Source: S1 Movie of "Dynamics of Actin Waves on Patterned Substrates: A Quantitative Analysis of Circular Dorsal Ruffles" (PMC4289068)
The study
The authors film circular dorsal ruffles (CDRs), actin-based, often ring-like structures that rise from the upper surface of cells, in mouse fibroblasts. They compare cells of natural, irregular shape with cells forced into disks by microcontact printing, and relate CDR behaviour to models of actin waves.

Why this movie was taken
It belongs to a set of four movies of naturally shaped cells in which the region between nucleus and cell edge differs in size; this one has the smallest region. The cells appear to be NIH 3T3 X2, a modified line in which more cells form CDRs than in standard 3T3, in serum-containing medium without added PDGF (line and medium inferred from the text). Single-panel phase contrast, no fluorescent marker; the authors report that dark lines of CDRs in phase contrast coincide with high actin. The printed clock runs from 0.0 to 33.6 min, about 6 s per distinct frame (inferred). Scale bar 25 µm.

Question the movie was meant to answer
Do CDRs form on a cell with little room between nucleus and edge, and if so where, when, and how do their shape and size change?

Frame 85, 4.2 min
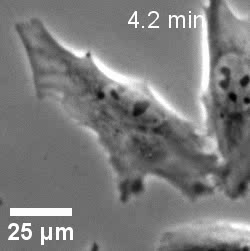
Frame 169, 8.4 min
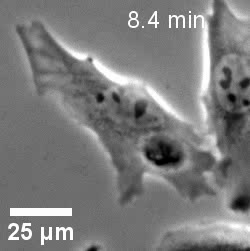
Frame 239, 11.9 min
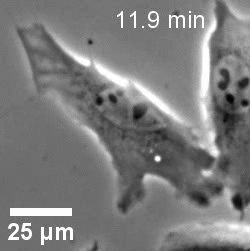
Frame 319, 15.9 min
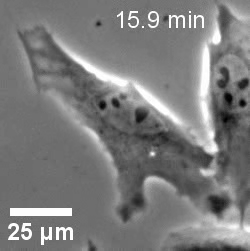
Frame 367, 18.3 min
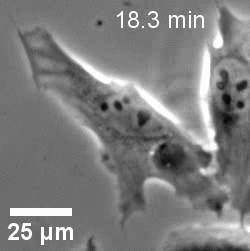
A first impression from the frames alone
Successive initiation sites step toward the neighbour contact, then stay there. Seen: the second and third rings each start about 6-8 µm closer to the contact than the one before, and the fourth starts near the third. The nucleus moves mainly toward the lower margin over the movie, so the sideways step is not explained by the ring site simply riding with the nucleus. Inference: either the last site stays refractory and the next ring fires beside it, or a trigger near the cell-cell contact gradually takes over. The final repeat at one site argues against a pure 'move away from the refractory zone' rule, although the longer wait may have allowed recovery.

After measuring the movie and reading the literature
Repeated actin rings start at shifting places
In one fibroblast that makes an actin ring on its upper surface four times in 30 minutes, the second and third rings each start about 6 and 8 µm nearer a neighbouring cell and the fourth starts about 3 µm from the third, but a second cell shows similar-sized jumps that reverse direction, so a pull from the neighbour is not shown.

First, what could not be settled: no movie opened allows a with-and-without-contact comparison, and a test of the 'beside the remnant' rule came out against a strict version. The cause of the stepping is therefore untested.

Circular dorsal ruffles are actin rings that rise from a fibroblast's upper surface and often recur. The observation is real in this one cell. Four rings begin at about 0.7, 6.6, 15.9 and 26.1 min. Two of three steps, 5.7 and 8.2 µm, go toward the neighbouring cell; the third is 3.2 µm. Image drift is negligible and the nucleus moves too little to carry the first two steps. Against the simple story: relative to the nucleus the fourth site steps back 3.8 µm; a dark patch already sits near the contact when the movie begins; and three of four rings shift away from the contact as they age.

Loss of space does not force the first two steps, because the previous sites still had 10.9 and 9.6 µm of clearance. It can explain why the fourth ring is not back at the first two sites, which by then had 2.2 and 4.1 µm (hand-drawn outlines).

The one usable control, S5, has eight rings. Its start points also shift, 2.7-13.8 µm per step, but with reversals (some onsets uncertain). Shifting repeats in 1 of 1; stepping then staying in 0 of 1. S2, S11 and S12 have no successive rings to compare.

Placing sites at random in the measured pocket, a run this directed has P about 0.01 in one direction and 0.02 in either, and 0.055 if step size is ignored. That counts against fully independent sites, but the criterion was chosen afterwards and there is one cell. The remnant rule fits 3 of 3 transitions here, no more than chance (15-24%), and only 2 of 7 in S5. I favour wandering within a confined patch (about 60%), with refractoriness (18%) and a contact cue (12%) open.

The paper says these rings re-appear at the same position and cites this movie. That is loose: the shift is about a ring radius, and its own Fig 2D-E shows wandering origins. PMC5902610 reports rings recurring at one location and at diverse peripheral positions. What is left as new is only the measured steps in two cells: a modest detail with an undecided cause.

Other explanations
1. Local refractoriness, next ring beside the last remnant (about 18%). For: 3 of 3 next onsets here lie at or beyond the last remnant's rim (8.5, 9.1, 5.8 µm from the late centroid against equivalent radii 5.7, 6.2, 5.7; R3→R4 is borderline). Against: only 2 of 7 do so in S5 (9.8 vs 7.8 and 10.1 vs 9.8 outside; 5.5 vs 7.6, 7.7 vs 8.8, 7.5 vs 9.5, 4.6 vs 8.3, 3.1 vs 8.2 inside). A geometry-matched null gives each observed distance or more with P 0.27-0.68, and all three at ≥6.7 µm in 15-24%. This test came out against a strict rule; a weak or short-lived refractory effect remains possible.
2. Contact-dependent trigger (about 12%). For: distance to the contact falls from ~25 to ~11 µm and the directed run is unlikely for independent random sites. Against: R1-R3 drift away from the contact, R4 steps back in the nucleus frame, a possible earlier event near the contact. Test needed: a matched contact-free cell or contact marker; neither is available.
3. Slow displacement of the favoured site with cell shape, or riding with the nucleus or image. Image drift and nucleus carriage are excluded for steps 1-2; gradual relocation with cell polarity is untested (about 7%).
4. Detection or display artefact (below 3%): patches visible by eye and above pre-onset noise SD of 2.6-4.5 grey levels.

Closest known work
Nearest: PMC4289068 (source, opened): periodic re-appearance, recovery time, ring translocation; calls the site the same and does not map onsets. Left as new: only the measured onset steps in this cell (3 transitions) and S5 (7).
PMC5902610 (opened): RAB35-induced rings recur at the same location, others in diverse, generally peripheral positions; no onset-to-onset steps or contact effect in the passages read.
PMC5481797 (opened): rings start at localised points, reverse at nucleus or edge, collapse; bistable front model; no rule for the next site in the passages read.
PMC7616836 (opened): stalled-wave review of cups including dorsal ruffles; no rule on repeat sites in the passages read.
PMC8479871 (search result only, not opened): membrane geometry pins and guides excitable waves in Dictyostelium.

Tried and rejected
The strict 'next ring starts outside the last remnant' rule was tested in a check and rejected as general (5 of 10 transitions over two cells; no more than chance here). Loss of space forcing steps 1 and 2 was tested and rejected. The first nucleolus tracker was mis-seeded and replaced. The first S5 onset pass was replaced by a check, but S5 events 2, 3 and 8 were already ring-like or patchy at detection, so those onsets are uncertain by several µm. S5 nucleus tracking failed after about frame 431 (low correlation, search limit reached), and its frame-331 shift touches the limit, so S5 steps are image-frame only. A simple 1-D null was replaced by the geometry-matched null. Outlines and contact distances are by eye.

